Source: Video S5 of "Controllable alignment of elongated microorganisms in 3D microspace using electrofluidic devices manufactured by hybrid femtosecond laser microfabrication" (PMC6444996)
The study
The authors use femtosecond-laser processing and metal plating to build electrodes inside closed glass microchannels, and test what AC electric fields do to the swimming of Euglena gracilis (strain Z, NIES-47), an elongated, flagellated single-celled microorganism.

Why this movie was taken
It is the field-on recording for a device with square-outline electrodes on the top and bottom inner walls of a channel about 500 µm high. The view is from above, through the transparent window (about 500 × 500 µm) in the electrodes, focused on the middle X–Y plane; z is the viewing axis. An AC field (20 Vp-p, 0.8 MHz) is applied between the two electrodes. A high-density cell suspension was used; a separate movie shows it without field. Single panel, transmitted light, no fluorescent marker described. Imaging area about 160 × 120 µm; no scale bar or clock in the frames shown. Frame interval and movie duration are not stated, nor whether the field is on from the first frame.

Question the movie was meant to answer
How do the cells swim and how are their bodies oriented relative to the viewing axis under this field, and how many can be observed in a given time?

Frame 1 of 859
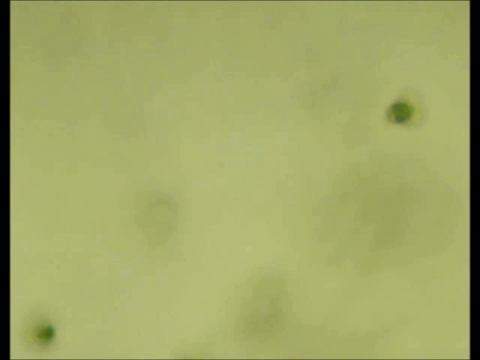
Euglena gracilis is a single cell, typically about 50 µm long and 10 µm wide, wrapped in a flexible protein-strip pellicle and packed with chloroplasts, whose chlorophyll provides most of the contrast here. One emergent flagellum at the front pulls the cell forward while the body rolls about its long axis, and a photoreceptor beside the eyespot lets it steer by light. Left alone, such cells swim in many directions, so a top view should catch many of them lengthwise. The experiment asks whether an AC field along the viewing axis overrides that freedom. At 0.8 MHz the field reverses far too fast to drag the cell electrophoretically; more likely, it polarises the elongated body and the induced dipole is torqued into line with the field, leaving the flagellum to supply propulsion.

Already, the two cells nearest focus present compact, round green profiles, the larger roughly 9 µm across, about one body width. That fits cells standing end-on, along the viewing axis, and suggests the field may already be acting. A cell contracted into a ball should look wider, though one frame cannot exclude it. The faint, broad shadows are probably cells well above or below the focal plane, so the population occupies the channel's depth; swimming cannot yet be judged.

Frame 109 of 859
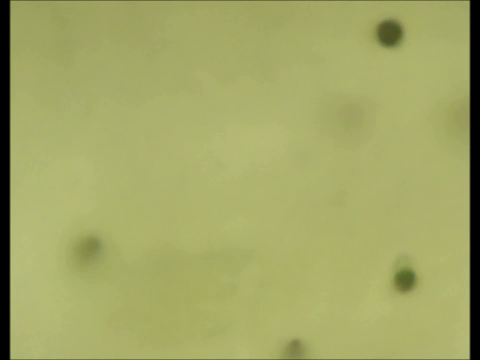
The cells are crossing the focal plane end-on, swimming mainly along the viewing axis rather than across it. Several follow the same order: a faint shadow, a small chlorophyll-rich point, a dark round section about one body width across, then a fading smudge. The focal plane thus probably samples one tapered end, the wide mid-body and the other end in turn, which strengthens the end-on reading over contracted balls. One such cell shifts sideways only a few micrometres during its passage.

Alignment is not perfect: a few cells show oval, tilted sections, and one drifts some 15 µm or more sideways, probably as flagellar thrust carries a tilted body off axis.

The shared order hints that these cells travel the same way. An AC torque sets an axis but no direction, so light or gravity may supply the bias, though whether they go up or down cannot be read here. About nine cells have already come through focus, so axial swimming delivers a steady supply.

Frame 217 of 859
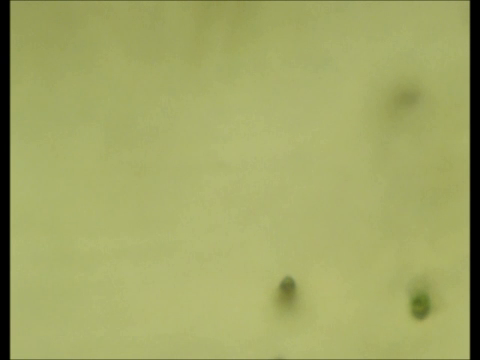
The cells keep streaming through the focal plane along the viewing axis, but the field seems to constrain them rather than lock them rigidly. About six more Euglena come into focus, and none displays its roughly 50 µm length. The dark round cell and its chlorophyll-rich neighbour from the previous frame fade almost in place, as expected for bodies swimming straight out of focus. Others tilt: one resolves from a pale ghost into an oval, then a curved section about 14 µm long, and slides some 20 µm sideways during its passage. Because its neighbours had hardly shifted, bulk flow is an unlikely cause; flagellar thrust along a tilted axis, perhaps with pellicle bending, fits better.

The shared direction I suggested earlier now looks less universal. Most cells appear as pale ghosts and leave as grey smudges, but one near the curved cell seems to reverse that order, so it probably swims the opposite way. An alignment torque that sets an axis but not a heading would allow both.

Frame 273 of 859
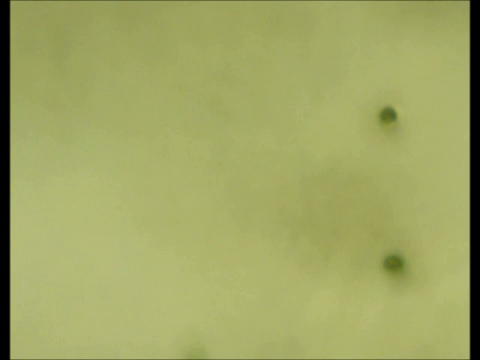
The two Euglena that were in focus swim out of the plane, and two others replace them, all end-on. The right-hand cell of the departing pair becomes a full round section about 8 µm wide, then shrinks to a grey cap and a smudge with little sideways shift. A contracted ball could also blur out, but the narrowing cap better fits a tapered end leaving focus.

The arriving pair starts as broad pale shadows, sharpens almost together to chlorophyll-rich points, then to dark sections of 6–7 µm. All this repeats the earlier order, so most cells probably share a heading; none clearly reverses it here. Both shadows slide about 10 µm the same way before steadying in focus. A shared slight tilt, perhaps of the local field, could explain this, as could slanted illumination, so sideways shift alone is weaker evidence of individual misalignment than I suggested.

No cell shows its length, and the steady turnover suggests the flagella still propel cells normally under the field.

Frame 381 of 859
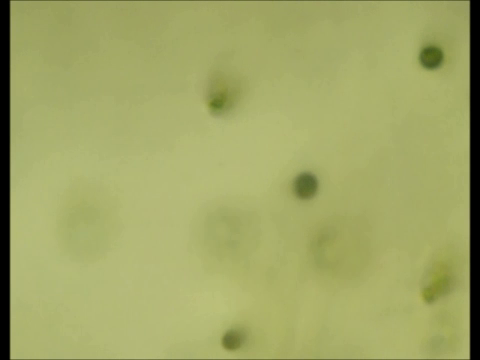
The cells keep swimming along the field axis, but they travel both ways along it. Eight more Euglena enter focus. Most follow the familiar order, such as the central cell, which goes from pale ghost to dark round section 8–9 µm wide with almost no sideways shift. Two run it backwards: one condenses from a grey smudge into a dark cap, a chlorophyll-rich section, then a pale ghost; the other is the most tilted cell so far. So the shared heading I favoured last time is only a majority bias, as expected if the induced-dipole torque sets an axis and the cell, perhaps biased by light or gravity, picks the direction.

The tilted cell shows a rod about 17 µm long and slides some 25 µm along that rod's own line. This supports flagellar thrust along an imperfectly aligned body rather than bulk flow, since its neighbours barely move. It becomes more compact as it crosses, from passing out of focus or possibly from realigning.

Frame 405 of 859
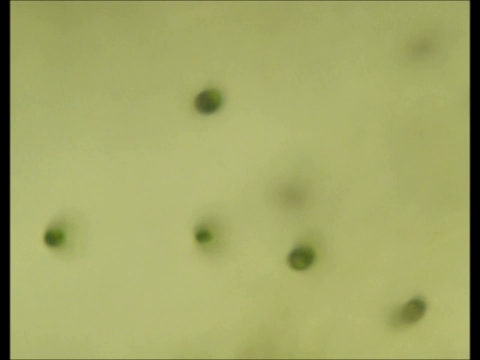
Under the field, the Euglena go on swimming along the viewing axis. Three finish crossing the focal plane and fade to grey smudges, while three pale ghosts sharpen into chlorophyll-rich ends; the most advanced already shows a section about 9 µm wide. None clearly runs backwards here, so the majority heading holds.

The cell near the edge shows how a tilted body swims. Its lower-left end sharpens first, a rod about 15 µm long follows, then that end blurs while the opposite end comes into focus, yet the sharp part shifts only some 7 µm. A rod advancing along its own axis would do this, so thrust apparently follows the body even where alignment is poor.

The upper cell's section goes from round to oval, changes slant and rounds up again, probably as its body wobbles while rolling, though pellicle bending is possible. The torque seems to leave that freedom.

The three arrivals shift about 9–13 µm the same way, again fitting a shared tilt or slanted illumination.

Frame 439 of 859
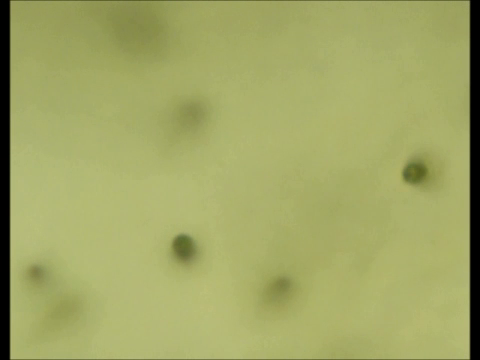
The Euglena keep swimming through the focal plane along the viewing axis while their bodies wobble about it. The central arrival, now about 8–9 µm wide, goes from a chlorophyll-rich point to a round section, then oval, round, oval and a different slant, while its position shifts by only a few micrometres. The upper and left cells also alternate between round and slanted sections before fading. A contracting body could change width, but repeated changes of slant fit better with the rolling, helical swimming known in free Euglena, in which an asymmetrically beating flagellum swings the body around its path. The torque would then hold the average axis without stopping that gyration, so an oval section need not mean lasting misalignment, as I sometimes implied.

The left cell passes from a sharp point to a smudge, whereas the central cell is still in focus, so crossing times differ. One new cell, near the right edge, condenses from a pale ghost to a dark section about 8 µm across, following the majority order. No cell displays its length.

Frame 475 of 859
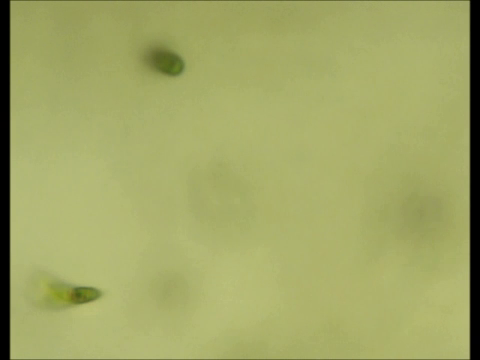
The field still directs the Euglena along the viewing axis, but one cell swings well away from it as it gyrates. The lower-left cell emerges from a grey smudge as a slanted rod of up to about 20 µm, turns nearly round at 8–9 µm, leans out again as a shorter rod, rounds up once more, then lies as a tapered profile about 21 µm long. Over some 20 frames its slant turns predominantly one way, through well over half a turn. Such an ordered sweep, with the body alternately steep and inclined, suggests wide, helical gyration that the torque does not fully suppress, though pellicle bending may contribute. Only the right part of the final profile is sharp, so the cell is still inclined through the plane, and these profiles remain well short of a typical full length.

This cell ends with a pale, ghost-like rear portion, and the upper cell also sharpens from a grey smudge. Both reverse the majority order, so they probably travel the opposite way.

The right and central cells fade in the usual order while shifting about 12–16 µm the same way. The upper cell shifts partly that way too despite its apparent opposite heading, which a shared tilt alone does not explain.

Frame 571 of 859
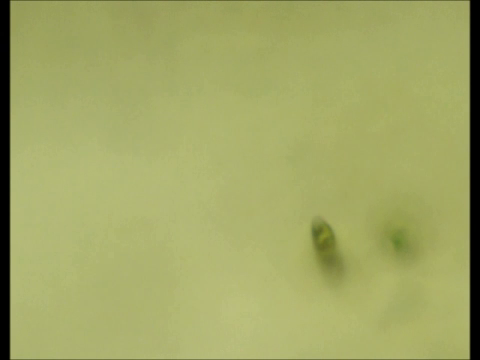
Euglena cross the focal plane in both directions along the field axis, and the two cells I suspected of opposing the majority now complete the reversed order. The upper cell rounds into a section about 9 µm wide, shrinks to a chlorophyll-rich point and fades almost in place. The lower-left cell keeps about 20 µm of its body in view at first, but sweeps that long profile through more than 120 degrees within about eight frames before it shortens to a point and fades as a ghost. A body tilted at a nearly constant angle and turning about a nearly fixed place is precessing round the field axis, so gyration explains its wide swing better than pellicle bending or lasting misalignment.

The central cell follows the majority order, from pale ghost to round section to grey smudge, shifting sideways mainly as it leaves focus. After it the plane is nearly empty, so delivery is irregular, as expected from independently swimming cells.

Two more cells then arrive. One slowly condenses to a chlorophyll-rich point; the other appears as a rod about 25 µm long, displaced some 18 µm roughly along its own line. The torque thus still permits strong tilt, though this rod's heading is unclear: its blurred rear looks like the exit-side smudges, so it may be swinging as well as advancing.

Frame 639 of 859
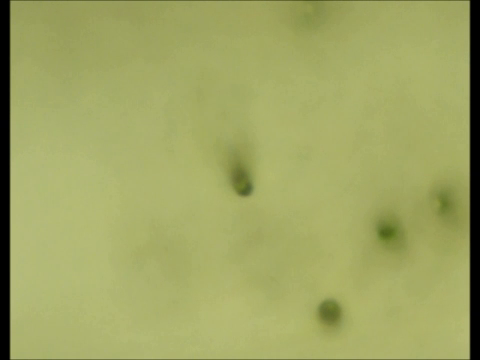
The field keeps the Euglena swimming along the viewing axis in both directions, and the rod whose heading was unclear now shows it. Its trailing half sharpens into a dark section, its other end turns ghost-like, and the whole body fades from about 25 µm long to a compact blur. That is the reversed order, so it probably swims against the majority, its tilt partly relaxed or hidden by defocus.

Another cell emerges from a grey smudge as a slanted streak, with its leading end sharpening and advancing roughly along the body's line. It too probably opposes the majority and is strongly tilted.

The lower cell follows the majority order, from pale ghost to a round section about 8 µm wide. Two more ghosts appear at the edges.

Crossing speeds differ strikingly: the chlorophyll-rich point on the right only slowly darkens while the rod leaves entirely. Its flagellum may be delivering weak axial thrust, so the field apparently orients cells without setting their speed.

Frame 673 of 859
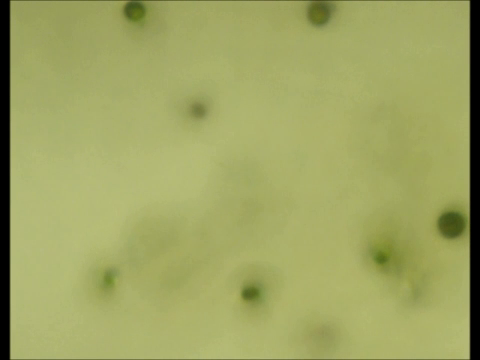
The field-aligned Euglena now cross the focal plane in a denser burst, mostly in the majority direction. Four new cells emerge as ghosts or chlorophyll-rich points, and one of them passes through a round section to a grey smudge while the slow cell on the right stays near focus. The earlier top and right-edge arrivals have reached round sections, 8–10 µm across.

The strongly tilted central cell completes the reversed order: its curved rod, about 15 µm long, shortens to an oval, a dark cap and a point, then fades almost in place. Its tilt was thus probably transient.

The lower cell alternates between round and slanted sections at least twice as it leaves. This near-regular return fits helical gyration better than irregular pellicle bending.

The slow cell does not keep darkening, as I implied: it broadens into a paler, ghost-like body, then narrows to a point again, shifted about 9 µm. It may have stalled, backed away or changed shape; an overlapping neighbour is possible. So alignment does not guarantee steady axial progress.

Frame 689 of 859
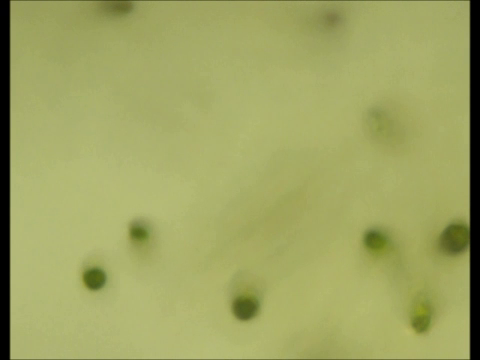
Several Euglena now occupy the focal plane at once, still mostly end-on and following the majority heading. The lower-left cell goes from a chlorophyll-rich point to a round section about 8 µm wide with little sideways shift, and its new neighbour condenses from a ghost to a point just behind it. The top-right cell fades to a smudge.

The right-edge cell swings from round to a slanted oval about 13 µm long and back towards round, almost in place. This is consistent with gyration about the field axis, though pellicle bending could contribute.

The slow cell finally gains a round section about 8 µm across, so it is probably advancing after all. A second cell sharpens beside it into an oval about 12 µm long, making the overlapping neighbour I mentioned a likelier explanation for its apparent retreat than true backing away.

A broad, slanted shadow persists in mid-field; it may be a strongly tilted cell far out of focus, so alignment away from this plane may be incomplete.

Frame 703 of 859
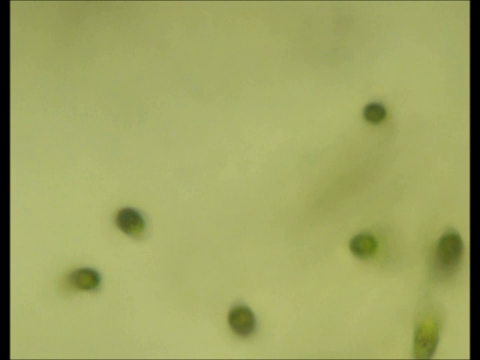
The end-on swimmers now pass their mid-bodies through the focal plane, so seven Euglena are visible near focus at once, the fullest view yet and an indication of how efficiently axial swimming supplies cells. The upper-right ghost sharpens to a chlorophyll-rich point and then a round section about 8 µm wide, shifting only some 3 µm. Several sections show a darker rim around a paler centre, probably peripheral chloroplasts surrounding the nucleus or storage granules, which supports a cut across the body.

The two left-hand cells change from round to oval almost in place, and the right-edge cell's slant rotates as it blurs, fitting gyration. The lower-right cell is more tilted: it elongates to at least 15 µm while leaving the field roughly along its own line.

The broad mid-field shadow slides about 20 µm along its length and shortens. This strengthens its reading as a strongly tilted, swimming cell out of focus, possibly turning toward the field axis, though defocus could also shorten it.

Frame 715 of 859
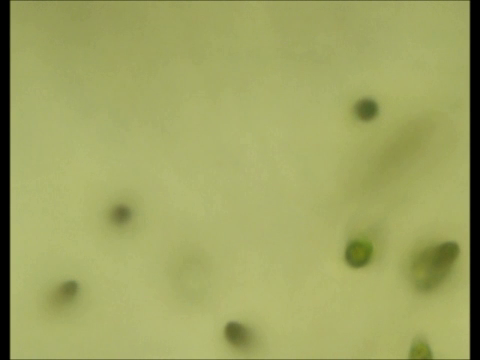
The Euglena leave the focal plane mostly in the majority direction, and one shows gyration unusually clearly. The upper-left cell passes from oval to nearly round, then its still-sharp end sweeps progressively from one side of its blurred remainder to the other before fading to a smudge. A continuous sweep about a nearly fixed position fits a tilted body precessing around the field axis as its flagellum drives it, better than irregular pellicle bending.

Its left neighbour and the lower cell narrow to grey caps, while the two inner right-hand cells keep round sections of 8–9 µm and shift only about 3 µm, so axial progress again differs between cells. A pale ghost appears mid-field, probably the next arrival.

The broad shadow slides another 20 µm or so along its length, but stays slanted and about 30 µm long, weakening my suggestion that it was turning into line. At the right edge, a textured, chlorophyll-rich body appears beside the dark cell; it may be a second swimmer or that cell's other end.

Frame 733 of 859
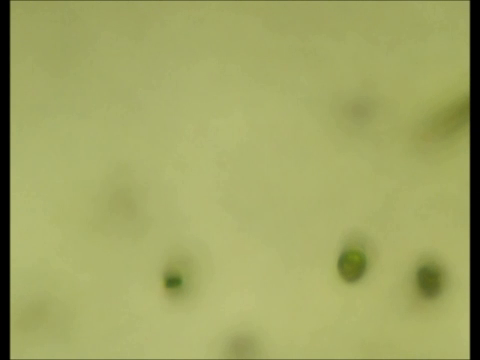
The field still holds most Euglena end-on, but the broad shadow now shows that one cell escapes this alignment. It darkens and narrows as it slides along its own line out of the field, so it is probably nearing the focal plane. At one point at least 40 µm of it is visible, though blur inflates that. This cell is apparently swimming largely crosswise and does not turn into line, contrary to my earlier suggestion.

The right-edge pair I could not resolve looks like two swimmers overlapping in the view. The older cell's dark end blurs and lies partly over the chlorophyll-rich body, and for a few frames the two sit side by side. The chlorophyll-rich body meanwhile goes from a pale, textured ghost to a dark section about 9 by 12 µm, as expected for a new arrival in the majority order.

The upper and left-hand cells fade in the majority order, while the mid-field ghost sharpens to a chlorophyll-rich point, shifting some 7 µm. The inner right cell stays in focus throughout with a slightly oval section whose tilt creeps round only gradually, so both its axial progress and its gyration are slow.

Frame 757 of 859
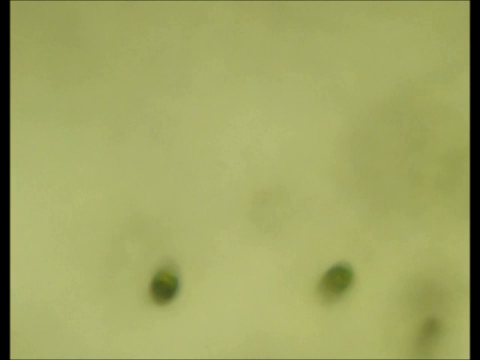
The focal plane thins out as most Euglena leave it along the field axis, while two keep swimming through end-on. The left cell advances from a chlorophyll-rich point to a dark section 8–9 µm wide, shifting only about 3 µm. The inner right cell remains in focus as an oval with blur growing at one end, so it is still crossing slowly. Its slant varies by no more than about 30 degrees over these 24 frames, a span in which earlier neighbours swept through half a turn or more, so it is now hardly gyrating.

The two overlapping swimmers near the right edge now part. One diffuses almost in place into a broad grey smudge, the usual axial exit; the other draws away as a tilted dark body and slides more than 10 µm out from under it, towards the edge. A single bending cell would be unlikely to split this way.

The crosswise swimmer leaves the field without visibly turning into line. A faint mid-field ghost may be the next arrival.

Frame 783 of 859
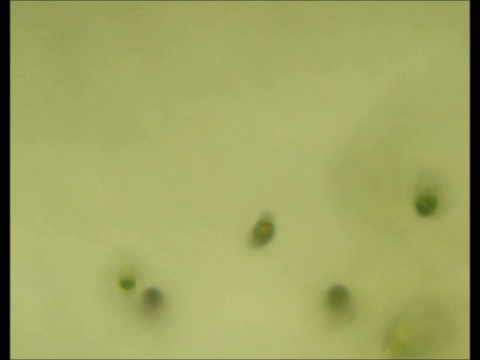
The Euglena renew the supply at the focal plane by swimming through along the field axis, all clear crossings following the majority order. The central ghost sharpens to a chlorophyll-rich point and then a round section about 8 µm wide, which becomes a slanted oval. The right-hand shadow reaches a similar section, a left-hand ghost has just become a point, and the earlier left cell fades to a grey smudge.

The slow inner right cell finally begins to leave. Its blurred remainder keeps one slant for most of the interval, then swings round beneath the sharp end, so its gyration had probably slowed or been hidden rather than stopped. The central cell gains a full section while this neighbour barely advances, again suggesting that thrust differs between cells under the same field.

At the lower right, a textured ghost replaces the smudge without a sharp section between them, so it is probably a new arrival. The arrivals and departing cells shift about 6–14 µm roughly the same way, which fits a shared tilt or slanted illumination, although slow drift is possible.

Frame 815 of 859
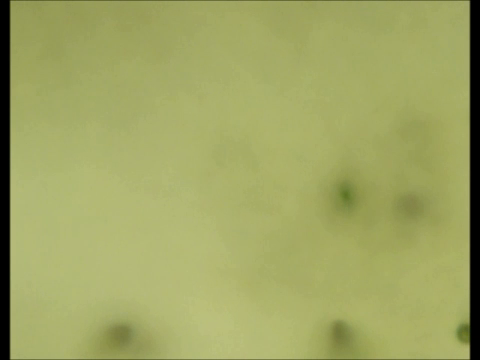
The Euglena swim on through the focal plane along the field axis, all readable crossings in the majority direction, but at very different rates. The left cell completes almost a whole passage, from chlorophyll-rich point through round and slanted sections to a grey smudge, and the central cell fades completely. Over the same time the slow inner right cell merely narrows as a dark cap, its blurred remainder keeping nearly the same slant beneath it, so its gyration is as sluggish as its advance. Neighbours under one field thus probably differ in flagellar thrust and rolling, rather than being carried by a common axial flow.

The left and slow cells shift about 18 and 12 µm toward the lower edge, whereas the right-hand cell fades after only about 6 µm, moving sideways. Uniform drift or one shared tilt cannot fully explain this, so individual tilt probably contributes.

The lower-right ghost sharpens at one end as it leaves the field, supporting its reading as a tilted new arrival. Another ghost condenses to a chlorophyll-rich point and a partial section appears at the right edge, so the supply continues.

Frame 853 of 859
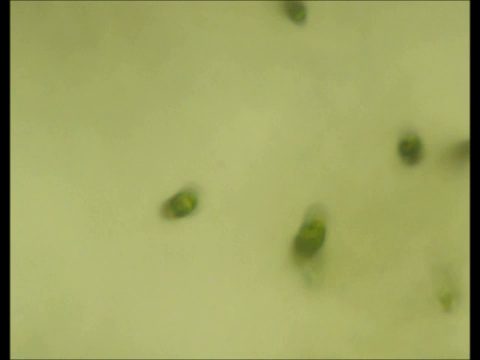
The Euglena deliver a fresh group to the focal plane by swimming along the field axis, while the slow cell at last blurs to a smudge in the usual order and slips out across the nearby edge of the field. The left and upper-right ghosts sharpen to chlorophyll-rich points and then round sections about 8 µm wide, the upper one shifting only some 5 µm. Another ghost is condensing at the lower right.

The larger central-right cell gyrates widely: its point becomes a round section, then an oval whose slant turns through more than a right angle, rounds up briefly, and leans out again with the slant still turning in the same sense, ending about 17 µm long. Pellicle bending may contribute, and the ghost below it is probably another arrival. The cell at the top edge sharpens from a grey smudge, so it may oppose the majority.

Near the movie's end, the picture remains of cells held mostly end-on but free to gyrate, choose heading and set their own speed. No cell has shown its full length in sharp focus, whereas in the separate field-off recording of this device many cells lie lengthwise, so the end-on posture very probably comes from the field.

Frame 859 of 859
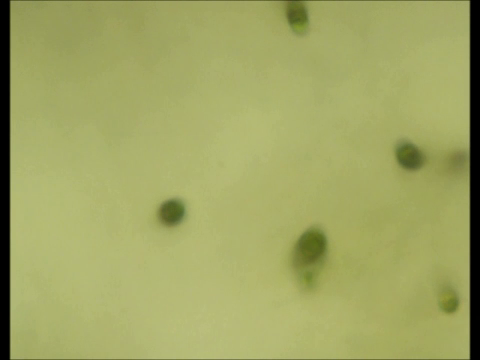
The Euglena end the movie still swimming through the focal plane along the field axis, and their tilts keep changing over just a few frames. The left cell goes from a slanted oval to a round section about 9 µm wide, shifting only 4–5 µm. The central-right cell also loses its long slanted profile and becomes a rounder section with a blurred remainder, so its strong tilt was brief. Gyration explains both, although passing from a tapered end to mid-body could contribute.

The ghost below the central-right cell condenses to its own chlorophyll-rich point, so it is very probably a second arrival. The lower-right cell grows from a point to a section about 7 µm wide, in the majority order. The top cell turns chlorophyll-rich and paler at its leading end, which strengthens its reading as an opposite-heading swimmer.

Seven bodies are in view and none lies lengthwise: the alignment holds to the end, while flagella still set heading and pace.

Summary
Euglena are elongated, so the AC field probably polarises each body and turns its long axis into line with the field, here the viewing axis. The torque sets an axis but no heading or speed; the flagellum supplies propulsion. Cells already appear end-on at frame 1, so the onset of alignment is not recorded. Throughout, they swim through the focal plane as a chlorophyll-rich point, a round section 8–10 µm wide, then a fading smudge, often with only a few micrometres of sideways shift. Most share this order, but about eight reverse it (within frames 163–217, 273–381 and 439–673, and probably one at the end), so they probably travel the opposite way. Many bodies gyrate: from about frame 389 sections alternate between round and slanted, and in the clearest cells the slant turns steadily in one sense, a full turn taking roughly 25–45 frames. Strongly tilted cells, with profiles up to about 25 µm, appear near 319, 457–481 and 561–647; these mostly become compact again. One cell swims largely crosswise and leaves unaligned (about 689–757). Supply is irregular, sparse near 550 and fullest near 703, and turnover continues to frame 859.

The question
Answered for orientation and swimming. Under the field, most cells swim along the viewing axis in either direction, with bodies roughly end-on but tilting and gyrating. Frames 1, 405, 673 and 859 show the compact sections; the sequences between them show the axial crossings, and frame 733 the clearest exception. No sharply focused profile exceeds about 26 µm. In the field-off recording of the same device, nearly half of the sharp, uncut profiles exceed 25 µm and only a few cells happen to be end-on. A companion recording with side-by-side electrodes shows random cells lining up soon after the field is applied and scattering after it is removed. Together these make the field the very probable cause. Some 40–60 cells came into focus over 859 frames, with about seven in clear focus at once; the authors' own legend reports about 45 cells in 1 min. Overlaps and cells cut by the edges make any count approximate, and crosswise cells at other depths may be missed.

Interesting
1. Most cells cross in one order, which suggests a shared heading. The pale and grey appearances seem to belong to the side of focus, because in the field-off recording whole lengthwise bodies look one or the other. The slant also turned, on average, one way in all sixteen majority cells measured and the other way in seven of eight reversed ones, though weakly in several, as expected if similarly rolling cells are seen from front and back. An AC torque should not choose a heading, so light or gravity, both of which guide Euglena (PMC8911436), may. I am confident of the bias but not of its direction or cause. Stepping the focus to calibrate which side is up, then reversing illumination or inverting the device, would test this.

2. Crossing times differ greatly between neighbours. Many cells pass from point to smudge in about 30–50 frames, while one, apparently the same cell throughout, stays near focus from about 570 to 830. Its slant also turns very little between about 715 and 815, so weak thrust and weak rolling may go together, perhaps because its flagellum is impaired; free Euglena roll about once a second while swimming near 50 µm/s (PMC11588070). The difference is clear; the cause is a guess. High-speed flagellar imaging and tracking in depth, with repeated field on and off, would separate these.

3. The crosswise swimmer (about 689–757) seems to escape the torque. It may polarise weakly, steer strongly or lie in a weaker local field. I am moderately confident it is crosswise, since it stays blurred. Varying voltage and frequency while following single cells in three dimensions, alongside field mapping, would help.

